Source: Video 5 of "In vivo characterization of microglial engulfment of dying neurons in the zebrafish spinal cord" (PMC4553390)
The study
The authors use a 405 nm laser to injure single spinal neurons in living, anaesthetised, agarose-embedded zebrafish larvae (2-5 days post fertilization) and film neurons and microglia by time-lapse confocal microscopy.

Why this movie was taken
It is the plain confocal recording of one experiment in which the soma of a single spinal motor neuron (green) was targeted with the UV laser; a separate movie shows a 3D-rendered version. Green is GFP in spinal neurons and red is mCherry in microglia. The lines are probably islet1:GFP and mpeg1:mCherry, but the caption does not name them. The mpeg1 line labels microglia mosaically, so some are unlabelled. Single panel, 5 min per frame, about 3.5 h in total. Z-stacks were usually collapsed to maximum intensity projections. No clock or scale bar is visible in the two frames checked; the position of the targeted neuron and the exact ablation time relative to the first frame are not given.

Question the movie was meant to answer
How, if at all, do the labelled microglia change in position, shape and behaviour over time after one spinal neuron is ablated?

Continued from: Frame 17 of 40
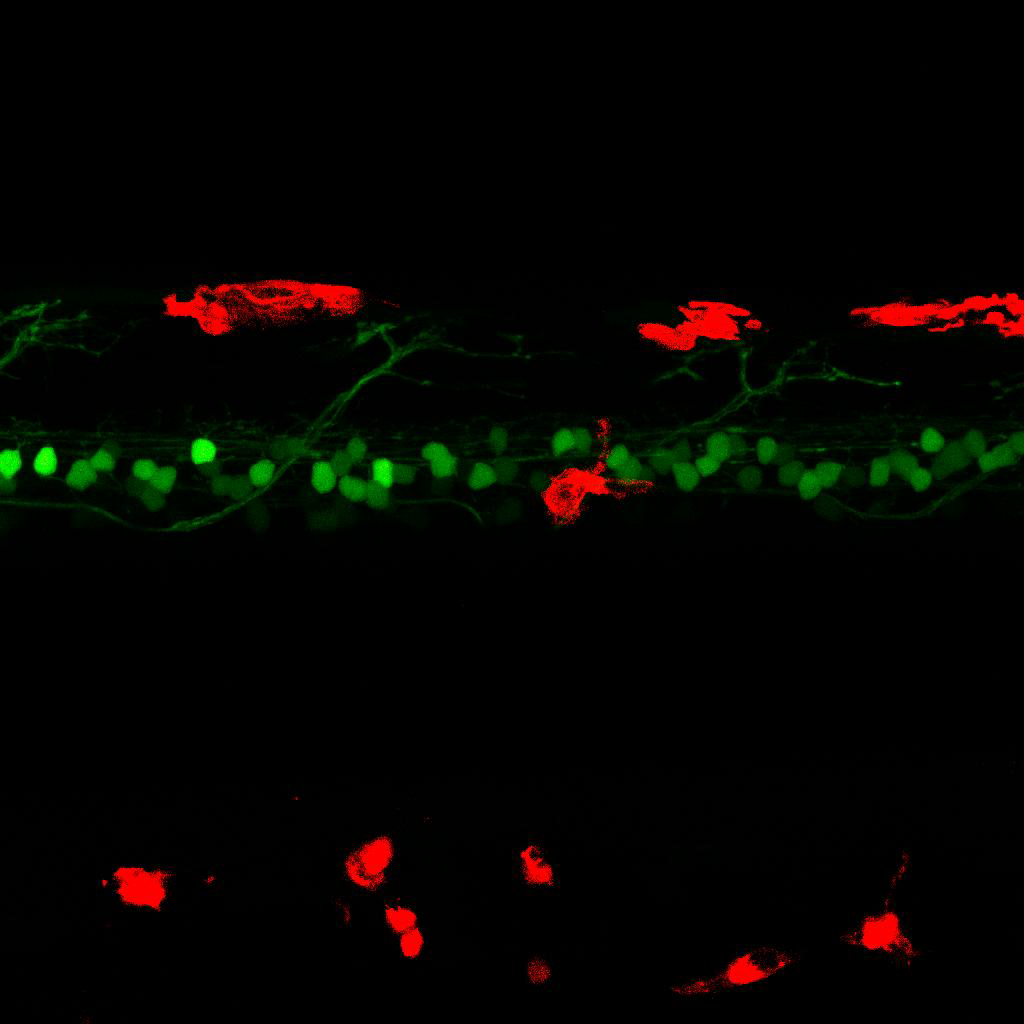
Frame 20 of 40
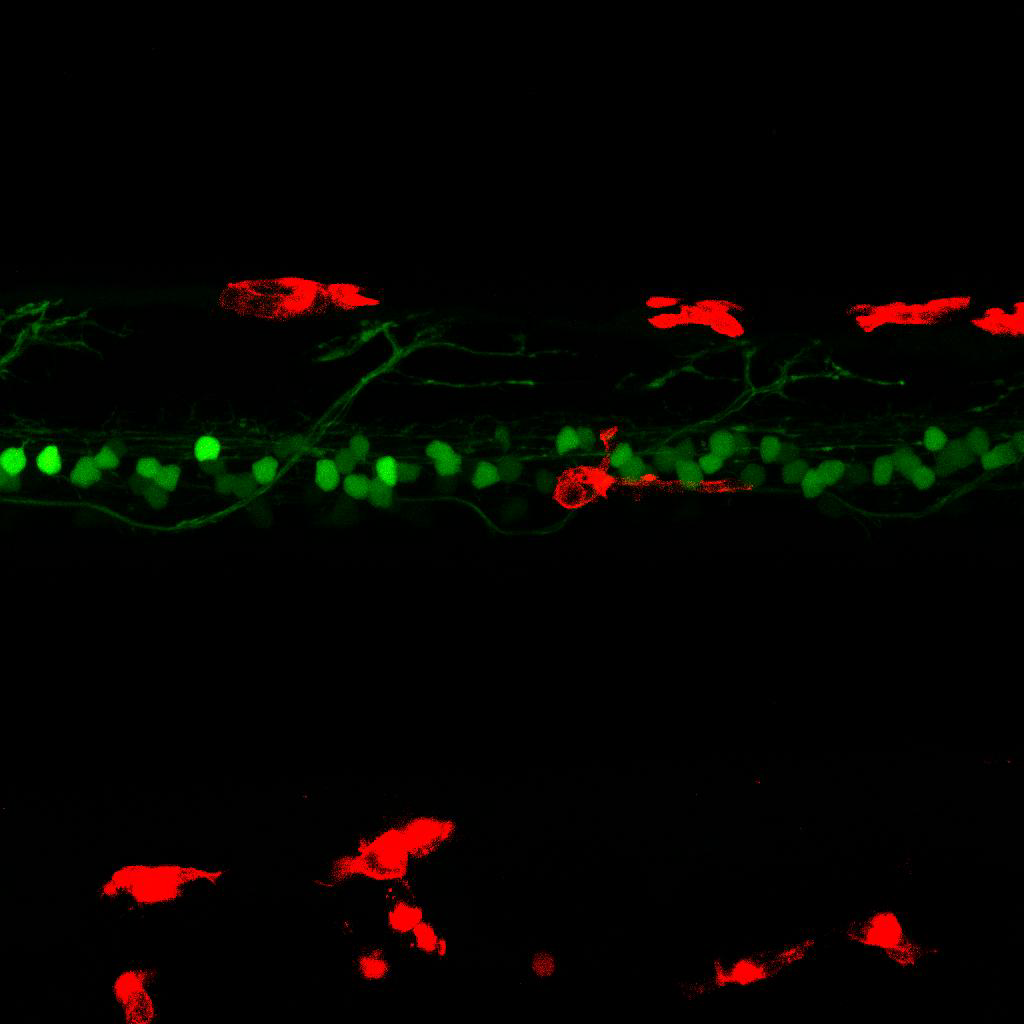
The microglia becomes more polarised, driving a long arm along the cord while its body stays in the gap. The axial arm lengthens from about two soma widths to five or six, with about half of that growth in the last 5 min as it thins. The dorsal arm nearly vanishes at 10 min and returns with a swollen tip, so the cell is still sampling while the axial arm persists. The ventral knob is drawn in, but the body shifts by only about half a soma width. This could be polarised surveillance or the start of departure, but it is not yet migration.

A dim compartment about one soma wide is clear again inside a sharp mCherry rim, which weakens my suggestion that a phagosome was shrinking.

A curved axon reappears below and rises toward the microglia, probably through refocusing, so the cell may sit where motor axons cross the row.

One dorsal cell slides along the body axis without descending; ventrally, a macrophage comes to overlap a larger one.

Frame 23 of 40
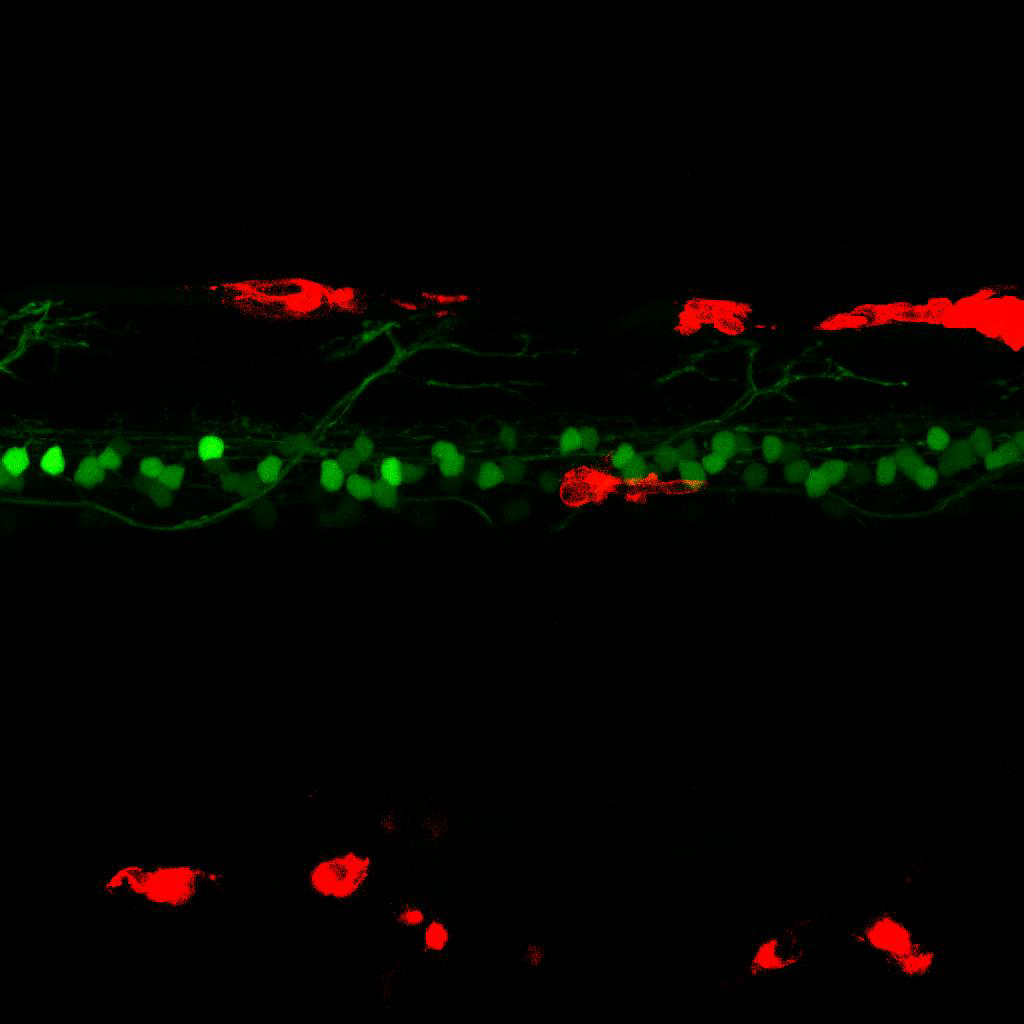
The microglia pulls back much of its long arm instead of following it out of the gap. The axial arm shortens from five or six soma widths to about three within 10 min, fastest in the first 5, then regains a little. It also thickens and grows a short ventral side branch, while the dorsal arm thins and almost disappears. The body tapers into the arm but hardly moves relative to neighbouring somata. Actin and membrane are probably being redistributed for repeated local sampling, although polarity still favours the same side.

The large dim compartment persists but is less sharply outlined, and still contains no clear GFP. Mixed signal where the arm crosses an intact soma is probably overlap. The curved axon loses its middle stretch without visible beading, more likely through refocusing than degeneration.

Dorsal mCherry cells crowd in along the body axis, and ventrally a large macrophage rounds up as its overlapping partner is lost from view; none reaches the site.

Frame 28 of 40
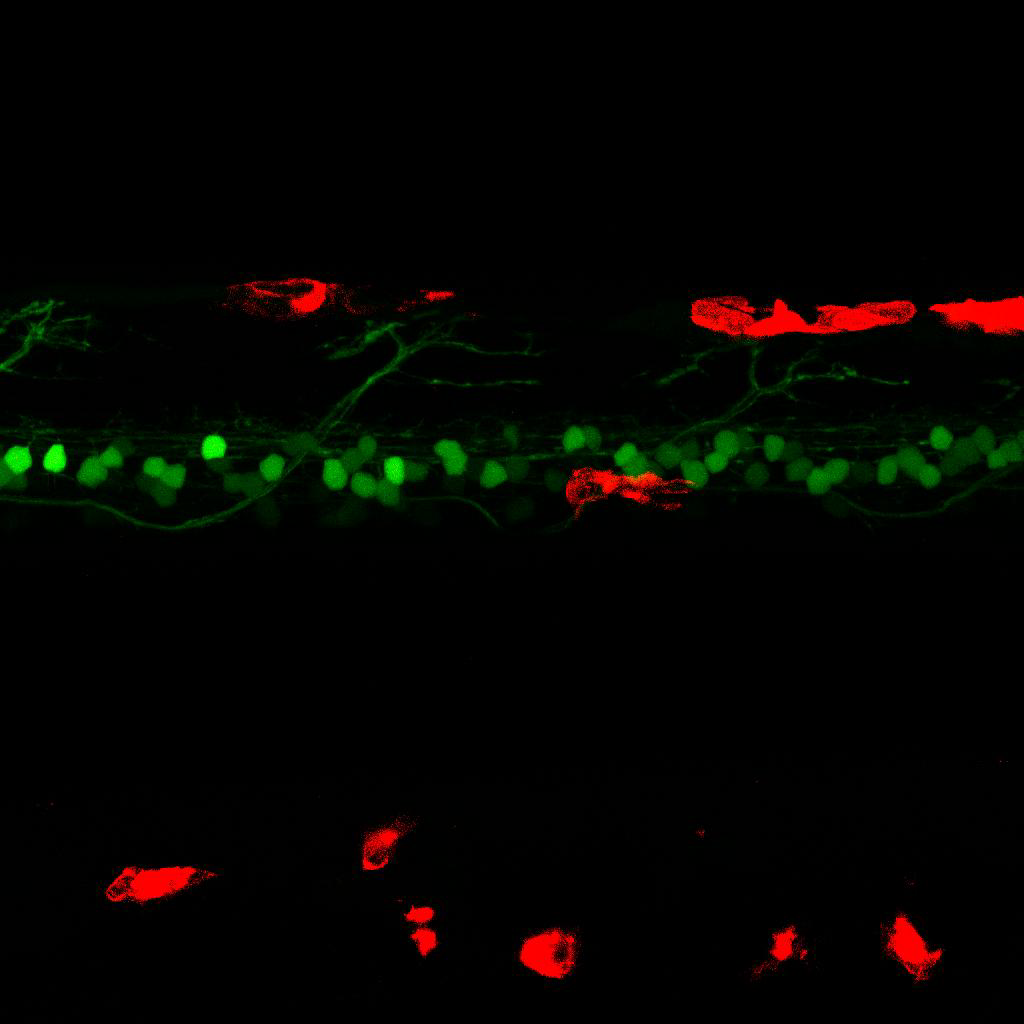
The microglia keeps working from its place in the gap, turning its single long arm into a branched search front. The body does not move relative to neighbouring somata over about 25 min, and the arm still reaches roughly three soma widths. Within that reach the ventral side branch lengthens into a parallel prong, largely collapses by 15 min, and regrows by 20 min, leaving two prongs and a short ventral foot under the body. Actin is probably being reused for repeated sampling of the same territory, which favours surveillance over departure.

The arm's base thickens while the body thins, and the dim compartment loses its clean outline. This could be digestion or emptying of a phagosome, but cytoplasm shifting into the arm would look similar. No GFP cargo is clear, and the contacted somata persist.

Dorsal mCherry cells lengthen into a chain along the body axis, then a gap opens within it. Ventrally, one macrophage repeatedly reshapes and another large one appears within 5 min, probably entering the imaged volume. Neither group approaches the gap.

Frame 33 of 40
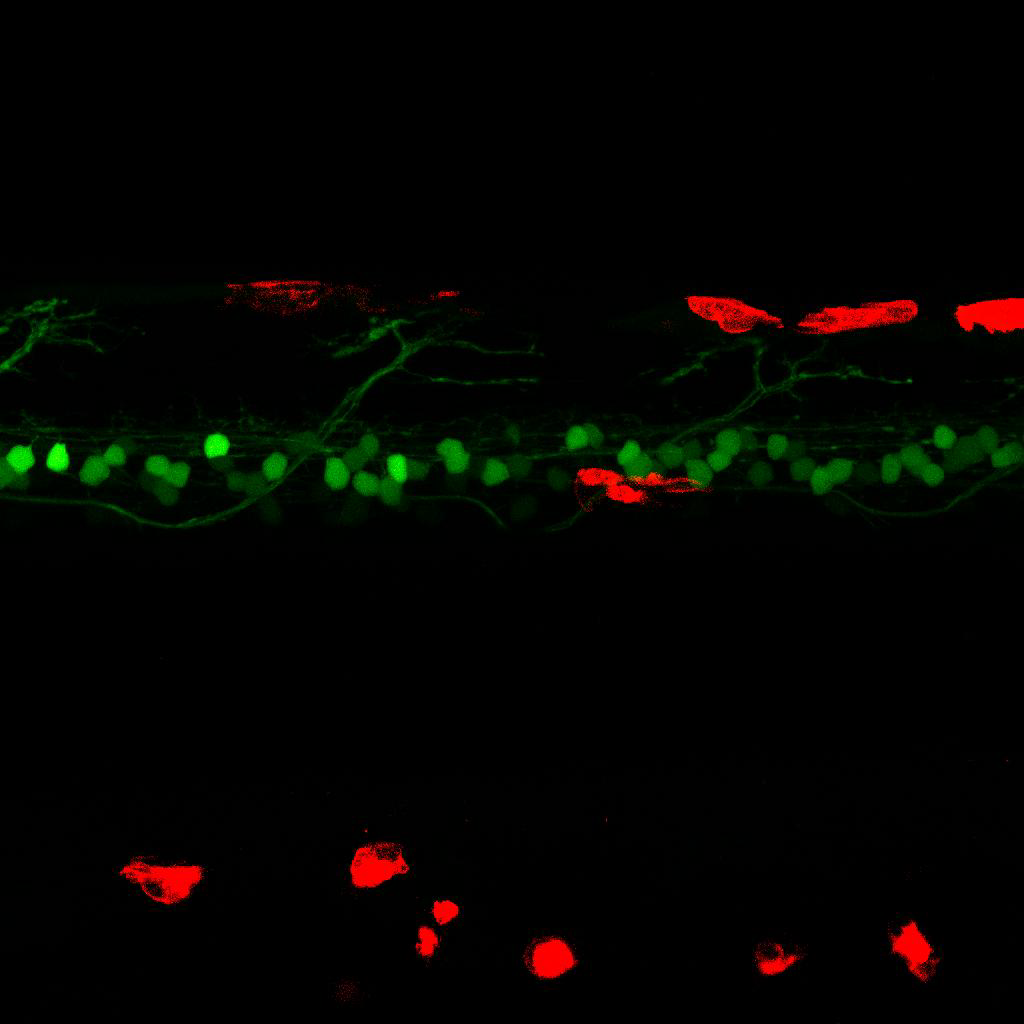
The microglia shifts its bulk into the arm, which could precede departure, though its rear is still anchored in the gap. The arm first thins into a single spike, gaining roughly one and a half soma widths by 10-15 min, then shortens again by 20 min. As it shortens, dense mCherry cytoplasm gathers in a ventral lobe at the arm's base, leaving the old body as a small upper lobe and a faint loop. Contractile flow from rear to front would explain this.

The rim around the dim compartment has thinned to this faint loop, which still encloses an unlabelled space about one soma wide. The compartment may therefore persist behind a thin wall as cytoplasm drains away, rather than having been digested or emptied; no GFP cargo appears inside.

The curved axon's missing middle stretch returns at 10-15 min, supporting refocusing rather than degeneration, and neighbouring somata persist.

The dorsal chain rejoins, then separates into distinct cells. One ventral macrophage rounds up with a brief tail while another broadens, both without travelling toward the cord.

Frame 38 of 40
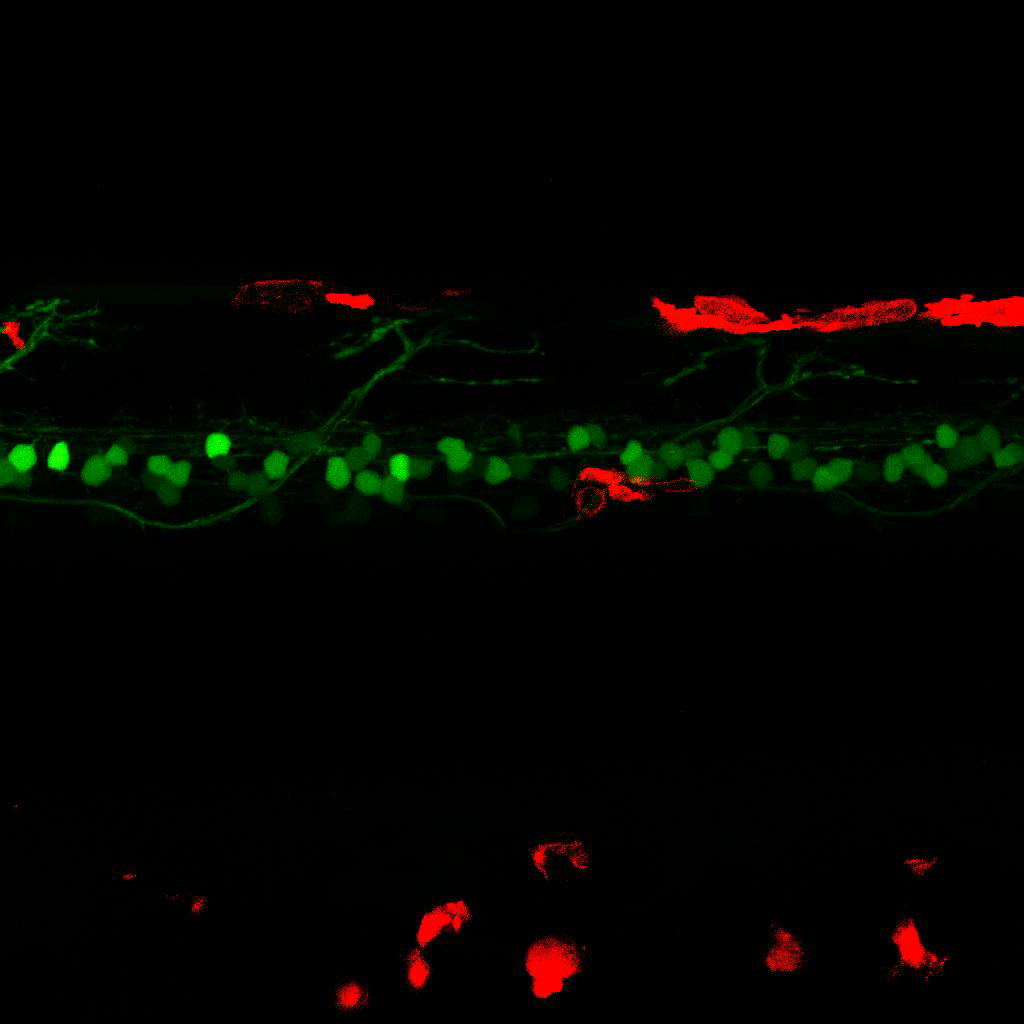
The microglia stays anchored in the gap and gathers a sharp-walled compartment at its rear, so the shift of bulk into the arm did not become departure. The faint loop behind the body tightens over about 15 min into a ring of mCherry cytoplasm, roughly one soma wide and sharply rimmed by the end. This may be the earlier compartment regaining a thicker wall or a new one. A phagosome, a fluid-filled vacuole or a process curling round something unlabelled would all fit. The only GFP within the ring is the curved axon crossing it in the projection, which looks intact and need not be inside the cell. The dense lobe stays at the arm's base while the arm thins, with little net change in reach, and neighbouring somata remain intact.

Dorsal mCherry cells come into contact or overlap again, and another reaches a distant arbor. Ventrally, two macrophages are largely lost from view within 10 min as another appears, probably by crossing the imaged volume. None approaches the gap.

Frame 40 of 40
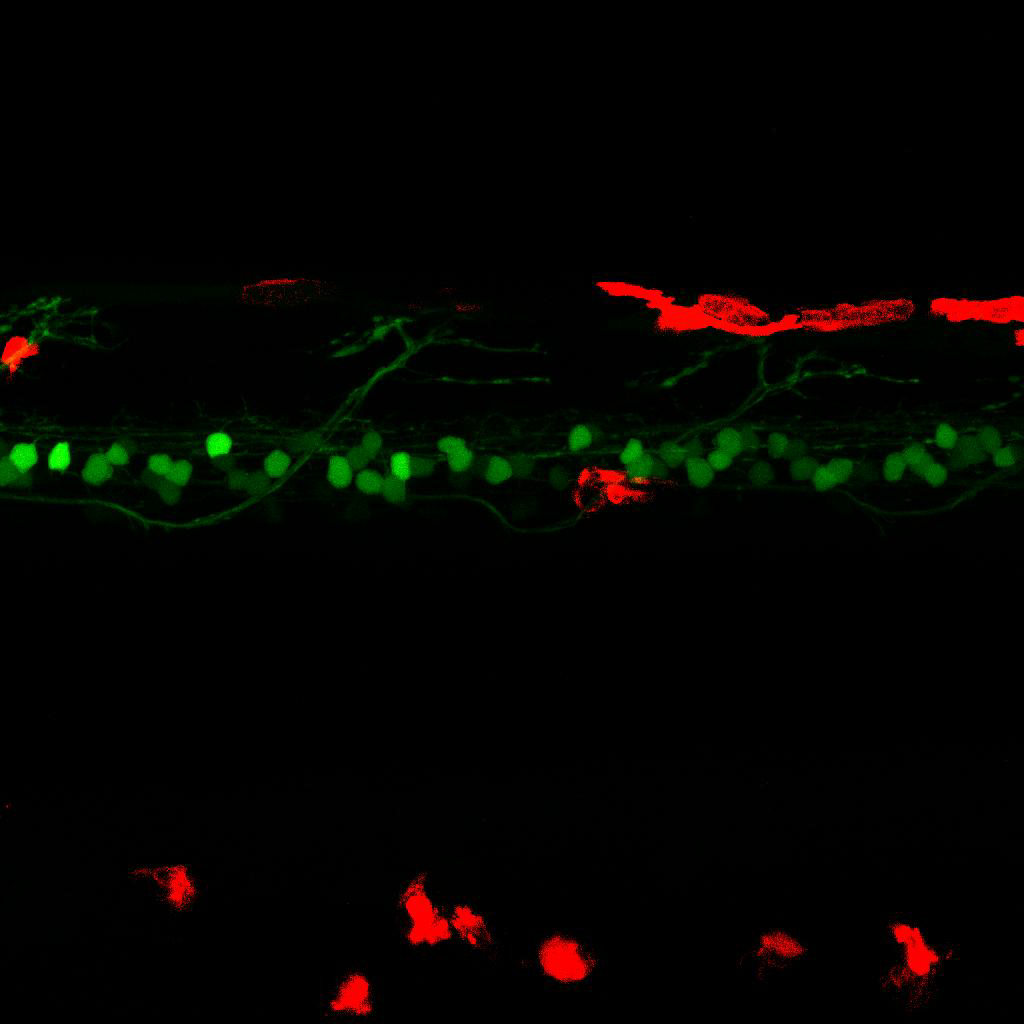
The microglia ends the recording still in the gap, drawing its search arm back toward its body. For 5 min the arm holds its reach as a thin closed loop, then shortens by one to two soma widths in the last 5 min while cytoplasm gathers at its base. The rear ring persists, then thickens and loses its sharp rim, so this compartment remodels within minutes; no GFP cargo is clear.

A dim soma just dorsal to the microglia fades without fragmenting. Other faint somata fade as the curved axon's ventral stretch becomes clearer, so refocusing is more likely than a second death.

Dorsally, the chain extends a process along the body axis and a gap opens within it, while a cell at the distant arbor moves part of the way down it, still far from the site. Ventrally, macrophages merge in outline and separate again.

Overall, one labelled microglia reached a candidate lesion with its tip within 10-15 min, gathered its whole body there and became compact by about 30 min, then stayed and sampled for nearly three hours. This fits local recruitment by a dying neuron and a probable phagocytic cup, but uptake of the corpse and the cue remain unproven.

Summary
Microglia patrol the spinal cord, and from other work they follow cues from injured cells and engulf corpses. At 0 min one labelled microglia lay stretched along the ventral edge of the motor neuron row. By 5 min a bright soma about eight soma widths ahead of its starting tip had lost nearly all its GFP, making it the candidate target. The whole cell crawled there: its tip reached the site by 10 min and overshot it by 15, its front swelled there at 20, and it was compact by 30. At 20 min the front formed a hollow, cup-like lobe, and at 45 min mCherry cytoplasm ringed a dim compartment slightly wider than a soma, probably a phagosome.

From 50 min the cell extended and withdrew fine processes. By 80 min it favoured one side, and its longest arm reached five to six soma widths at 95 min before shortening. It stayed in the gap until 195 min, remodelling its arm and rear compartment. Neighbouring somata mostly persisted; faint ones that dimmed were probably refocused. Dorsal mCherry cells and ventral, likely peripheral, macrophages kept moving without reaching the site.

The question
The movie answers partly. One labelled microglia changed position, shape and behaviour: it crawled to the candidate site (frames 1-5), became compact (7-10), then stayed and probed locally (11-40). No other labelled cell reached the site, though unlabelled microglia could have.

That ablation caused this is plausible but unproven. The lost soma fell below a tenth of its GFP while its neighbours, dimmed by a focal shift, kept a third or more, and it never clearly returned. A companion ablation also shows the target vanishing between the first two frames, so frame 1 is probably just before the laser fired. But the target is unmarked, there is no uninjured control, and the microglia already pointed toward the site in frame 1, so it may have been heading there anyway. Engulfment is likely but not shown directly: no GFP debris enters the cell, and the corpse was already dark. In a later study with the same laser method, microglia engulfed three of seven targeted neurons and only touched three others [PMC6096729], so arrival alone does not prove a meal.

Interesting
1. The dim compartment (45 min, again at 95 and 185 min) is probably a phagosome holding a corpse without GFP; the study's 3D rendering shows a hollow cup and its caption calls it phagosome-like. A fluid vacuole, or later a process curled round something unlabelled, also fits. Confidence is high that mCherry is excluded, moderate on a phagosome at first, low on whether later compartments are the same one. Single optical sections, a pH-stable neuronal label and a phagosome or lysosome reporter would test this.

2. The microglia stayed nearly three hours, probing mostly on the side away from its approach. It may be digesting, sampling lingering cues or retaining its migration polarity. The stay is clear; its cause is a guess. Sham laser exposure and a second ablation on the opposite side would help.

3. The microglia passed intact motor neurons without visible damage, while nearby mCherry cells did not come. The cue may be short-ranged, or tissue boundaries or cell identity may limit responses. Confidence is moderate, from one recording. Ablating at graded distances, with microglia-specific and cord-boundary labels, would separate these.

